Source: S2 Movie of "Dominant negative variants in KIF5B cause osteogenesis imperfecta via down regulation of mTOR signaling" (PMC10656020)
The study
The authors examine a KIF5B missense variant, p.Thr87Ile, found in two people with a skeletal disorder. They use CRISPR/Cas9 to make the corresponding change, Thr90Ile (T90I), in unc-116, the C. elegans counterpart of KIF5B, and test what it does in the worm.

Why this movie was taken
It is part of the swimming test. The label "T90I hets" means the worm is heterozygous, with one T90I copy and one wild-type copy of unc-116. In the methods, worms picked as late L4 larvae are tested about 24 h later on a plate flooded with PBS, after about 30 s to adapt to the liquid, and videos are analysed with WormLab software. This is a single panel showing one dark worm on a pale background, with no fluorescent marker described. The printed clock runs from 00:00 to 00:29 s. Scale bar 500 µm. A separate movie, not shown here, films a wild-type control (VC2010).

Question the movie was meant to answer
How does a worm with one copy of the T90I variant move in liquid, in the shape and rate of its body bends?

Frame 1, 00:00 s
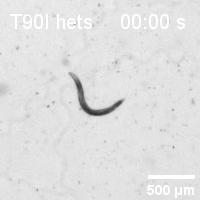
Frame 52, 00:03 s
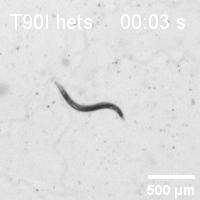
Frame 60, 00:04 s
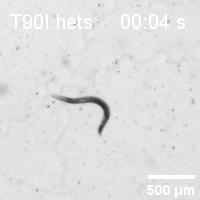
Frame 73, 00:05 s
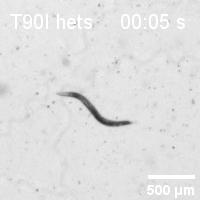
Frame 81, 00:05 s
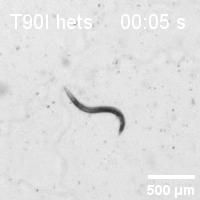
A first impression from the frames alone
Head and tail halves uncouple in both directions: each can alternate while the other is frozen. Seen: in the first 3 s the paler half swings one way and back (frames 1, 12, 24, 48) while the darker half keeps one bend. During the second coil (about frames 156-192) the reverse holds: the paler half stays locked in a loop while the darker end flexes slightly one way and then the other. Both failures have their boundary near mid-body. Known: the worm motor circuit has more than one rhythm-generating region, normally locked together by stretch feedback and neuronal coupling. Inference: the main fault may be intermittent loss of coupling between head and tail oscillators rather than slow or weak bending. A single swims-per-minute figure would hide this.

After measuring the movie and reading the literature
Head bends sometimes die out mid-body
In the one kinesin-1 mutant worm filmed, the first three head bends die out about halfway down the body, yet the same body later carries strong bends from tail to head, so the loss of coordination comes and goes, and a reversed failure with an alternating tail beside a frozen head half was not seen.

What cannot be shown comes first. One heterozygote and one wild-type worm were filmed swimming, no neuron was recorded, and the test of whether forward waves fail more than backward ones came out inconclusive: 2 of 10 against 6 of 10 half-waves crossed the body, p = 0.17, with 5 of 12 forward at the most lenient threshold.

The reader proposed that head and tail halves uncouple in both directions. I measured curvature along the body in every frame, with a worm-shaped model where coils hide the outline, and did the same for wild type.

The first half holds. In frames 1-46 the head half bends three times and 0 of 3 bends reaches the tail, which keeps one shallow curve at a fifth of the head's variation. In wild type 88 of 88 half-waves reach the tail. Noise is about 0.2 against a head swing near 6.

The second half is misdescribed. In coil 2 the rigid part is the mid-body; the head end changes most, and the tail shows one small flick and a drift. In 0 of 4 coils does the tail alternate beside a fixed head half.

The still frames also hid two backward bouts, 46-104 and 206-258. Bends start at the tail, 6 of 10 reach the head, and the worm travels about 220 um backward each time. The four that fail come as a coil begins. Tail bends are deeper than in wild-type forward swimming, so the tail is not weak. Later forward attempts are mixed: in frames 315-342 transmission looks as good as wild type, in 382-420 it is poor.

Seen, then: head-to-tail transmission is intermittent in this worm. Inferred: forward drive sometimes fails to recruit the body. A simple pause before a reversal remains a serious rival for frames 1-46. Reversal followed by a deep turn is a known sequence, though only 2 of 4 coils directly follow a reversal, and whether these coils are abnormally long cannot be judged without wild-type turns.

The source paper reports only thrashing rate, in Fig 2D and 2G and S3C Fig. The reader is right that one rate hides direction and wave shape. Balancer-matched controls have normal rates.

Head oscillation that does not propagate is the known kinker phenotype, and coiling after reversal is known in a potassium-channel mutant. Kinesin-1 papers read give rates and speeds. What is left as new is one worm's example of a known kind of failure.

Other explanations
1. Two-way loss of coupling between head and tail oscillators (the reader's reading). FOR: frames 1-46. AGAINST: 0 of 4 coils shows the converse, and 2 of 2 backward bouts are tightly coupled. About 10%.

2. Ordinary pause with head movements, then reversal and turn. FOR: published pause-reversal-omega sequence and head-curvature pulse; both backward bouts run into a coil; all 4 coils are to the same side. AGAINST: only 2 of 4 coils directly follow a reversal; coil 2 follows re-opening of the head and coil 4 follows a forward attempt; forward failure recurs in part in 382-410. About 35%.

3. Weak posterior muscle or passive drag. AGAINST: tail bends in reversals exceed wild type. About 3%.

4. Tracking artefact. AGAINST for frames 1-46: open shape, visible by eye, noise 0.2. A real limit for the head inside loops and for frames 361-380. About 2%.

5. qC1 balancer background. AGAINST: T90T and deletion heterozygotes, listed over the same balancer, thrash like wild type; that tests rate, not wave shape. Low.

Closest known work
PMC5780044 (passages read), nearest: after premotor interneuron ablation, and in 'kinker' mutants, the head oscillates but the oscillation does not propagate; with premotor interneurons and B motor neurons removed, animals mostly move backward with robust bending. Same: stalled head bends, competent reversals. Differs: ablation, not kinesin-1; not continuous stalling here. Left as new: that a T90I heterozygote can show this, in one worm.

PMC5780042 (passages read): head and tail can run at two frequencies when neck or mid-body coupling is disrupted. Differs: the tail there keeps oscillating.

PMC5030097 (passages read): pause, reversal, omega turn; coils are a body wave plus a head-curvature pulse. Crawling wild type.

PMC9049526 (passages read): twk-40 loss extends reversals and deepens bends; twk-48 loss gives brief forward coiling after backward movement. The same motif in potassium-channel mutants.

PMC13070256 and PMC11423817 (passages read): UNC-116 loss or reduction cuts body-bend rate and crawling speed, neuronal loss alone sufficing in the first; no curvature or coupling analysis in the passages read.

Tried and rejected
My first reading, that forward waves stall while backward waves are spared, was narrowed after the direct test. An earlier statement that later forward waves are attenuated holds for peak size at 75% in 308-345 (2.8 against 5.6) but not for detrended SD in 315-342, which equals wild type. Skeletons fail in coils; replaced by a model fit. Paleness orientation checked by continuity: no flips. Zero-lag correlation is no coupling test, since reversals give -0.95; lagged correlation was used. Inside coils slow drifts alone give r of 0.7-0.98, so it was not used there. Wild-type frames 18-46 were largely excluded: worm over text.

